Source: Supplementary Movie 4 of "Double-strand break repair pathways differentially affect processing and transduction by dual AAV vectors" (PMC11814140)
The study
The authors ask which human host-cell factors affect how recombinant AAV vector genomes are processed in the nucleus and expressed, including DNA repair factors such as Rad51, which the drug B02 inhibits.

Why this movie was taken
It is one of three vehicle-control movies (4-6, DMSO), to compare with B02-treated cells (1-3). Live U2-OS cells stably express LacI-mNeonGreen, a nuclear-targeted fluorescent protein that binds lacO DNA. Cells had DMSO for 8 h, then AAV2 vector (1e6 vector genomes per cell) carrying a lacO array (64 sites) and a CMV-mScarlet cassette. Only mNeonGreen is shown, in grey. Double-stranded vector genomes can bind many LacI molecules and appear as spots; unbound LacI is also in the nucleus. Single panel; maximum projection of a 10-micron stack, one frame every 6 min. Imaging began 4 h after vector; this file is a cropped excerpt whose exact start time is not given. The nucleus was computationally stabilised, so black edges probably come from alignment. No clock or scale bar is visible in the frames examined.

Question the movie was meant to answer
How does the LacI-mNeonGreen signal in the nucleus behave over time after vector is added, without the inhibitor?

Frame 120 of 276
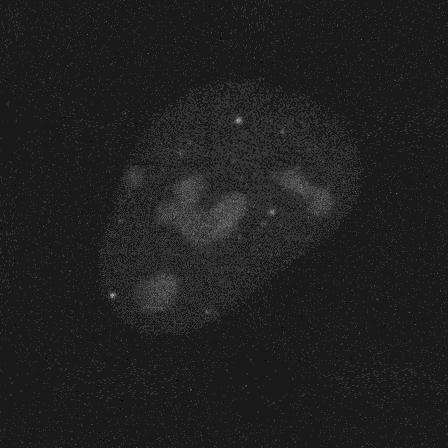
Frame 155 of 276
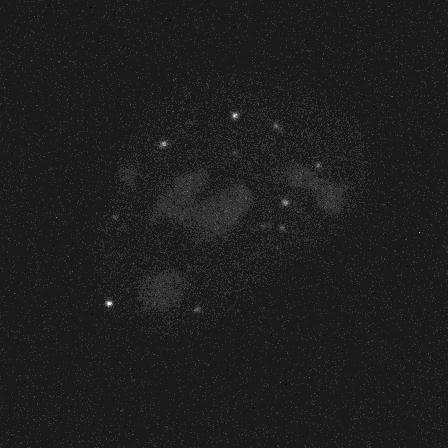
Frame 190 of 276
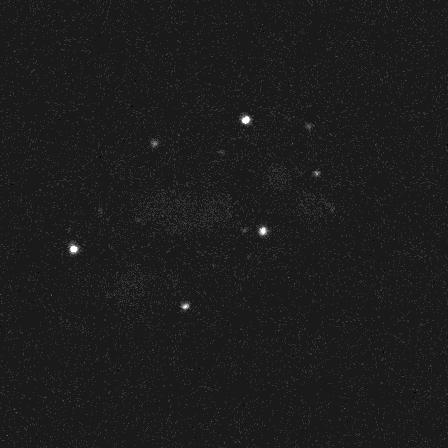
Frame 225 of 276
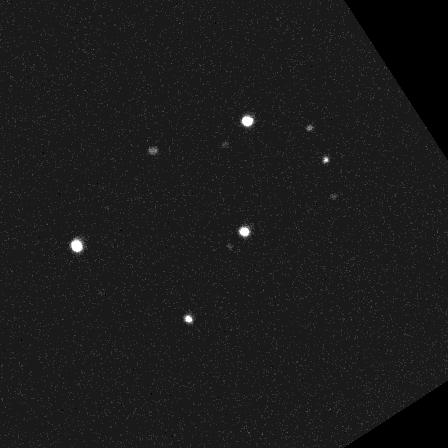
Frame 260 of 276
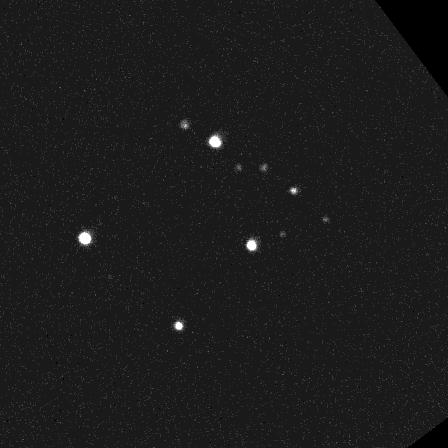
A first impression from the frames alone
A long-lived weak array becomes a dominant centre within about 1-2 h, just as free LacI runs out. The frames show this spot faint from roughly 118 to 181, bright by 189 and saturated at its centre by 197, with no visible partner arriving. It gains LacI while the free pool is becoming undetectable and while several equally weak arrays stay weak. Inference: a sudden increase in duplex operator at this site fits better than passive filling of existing sites. It could come from local copying, capture of single-stranded genomes that LacI cannot show, or abrupt array compaction.

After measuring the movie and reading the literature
Edge spot brightens alongside three others
The spot at the nuclear edge really does brighten over two to three hours, but it was already one of the two brightest spots, it dipped just beforehand, and three of the five other tracked spots at least doubled over the same hours, so it is not a sudden event confined to one weak spot.

Not testable here: unclipped three-dimensional intensity, DNA copy number and hidden single-stranded genomes. The cause of any brightening is therefore untested.

The first reader saw a weak LacI spot at the nuclear edge become dominant within one to two hours, and suspected a sudden gain of double-stranded vector DNA there.

The brightening is real. Summed projected signal rises from 5103 at frame 173 to 17,778 at frame 197, about 2.4 h, while clipped pixels go from 0 to 41. No bright partner is seen joining it, whereas the centre-right spot visibly meets a neighbour.

The framing fails in two ways. The spot was not weak: from about frame 116 to 170 it was level with the top spot as the brightest. It then dropped from a median of 6832 to 5103 before rising, and the reported start sits in that trough. Nor was it alone: 4 of 6 tracked spots at least doubled from frame 170 to 197 (2.4, 2.3, 2.5 and 4.0-fold); one rose about 1.6-fold and one stayed flat.

Three measurements count for the first reader. The edge spot has the largest absolute gain. The dip is its alone, and its shape hardly changes, so defocus is not shown. The dip is unexplained.

Across the other movies, 5 of 5 show a steep rise in total spot signal, but only 4 of 5 overlap the fall in free LacI; in Movie 5 the main rise comes after the pool is nearly gone. Automatic tracking found at least doubling in 25 of 37 spots, but its seeds and windows were selected, and it lost three known risers in the main movie. I treat it as weak support.

In this cell, bound LacI rises as free LacI falls from 21 to 4. That favours newly available operator over passive filling of fixed sites, and I keep this as an inference, at several sites at once. Diffuse signal falls far more than spots gain, so other losses act too.

The authors already report foci growing in size and intensity and warn that LacI depletion and unknown saturation limit sizing. Figures 3, 4 and Supplementary Figure 3 hold no intensity time course. In self-complementary AAV with another reporter, genome signal did not grow.

What is left is unequal growth: the bottom spot starts dimmer than a flat neighbour and ends brighter. That is one pair in one cell. Interest is low.

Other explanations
(1) Site-specific burst at A (capture of hidden single-stranded genomes, or local copying): about 12%. For: 3.5x from the trough, largest absolute gain, dip only at A. Against: 2.4x from f170, equalled by B and C and exceeded by D. Copying is least likely: the authors state rAAV genomes cannot replicate.
(2) Compaction or focus alone: about 4% for the rise. Against: the sum and area grow and three other spots rise. It may explain the dip, untested.
(3) Unseen dim merger as main cause: about 4%. No bright partner; the method does show C's partner.
(4) LacI redistribution onto fixed unsaturated arrays as the sole cause: about 5%. It may contribute: the paper says array saturation is unknown. Against: falling free pool, and E flat.
Signal balance is not testable: disk total falls 1.94 M (f1) to 0.35 M (f161), far more than spots gain, so bleaching, turnover or binding to unseen genomes also act, and the movie is a clipped projection.

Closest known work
PMC11814140 (source, opened): same cells; reports foci increasing in size and intensity, and free LacI depletion. Left over: per-focus curves showing unequal growth without visible fusion. PMC12178803 (opened, passages): nearest outside paper; live self-complementary AAV2 genomes with OR-GFP in U2OS; genome signal did not increase over time, but genome type and reporter differ. PMC8195378, PMC11575299 (search abstracts, not opened): AAV copying needs a helper virus. PMC6765135 (abstract only): LacI apparent affinity in yeast about 0.6 uM, so unsaturated arrays are plausible.

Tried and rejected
Automatic tracking of A before f173 followed another faint spot and was replaced by a hand-seeded track. Checks stopped with NaN errors and were not used for the claims. A censored Gaussian fit was dropped because clipped blobs drove sigma to about 5. Repeated frames rejected: smallest frame-to-frame difference 5.0 grey levels. Whole-nucleus focus change as cause of A's dip: not supported, since B-E show no dip and A's peak-to-sum ratio barely changed. Mass balance abandoned (clipped projection). Movie 6 pool level at about f110-145 includes a neighbouring nucleus. The automatic tracker of a check failed its own control for A, B and C in the main movie, so its counts are secondary only.

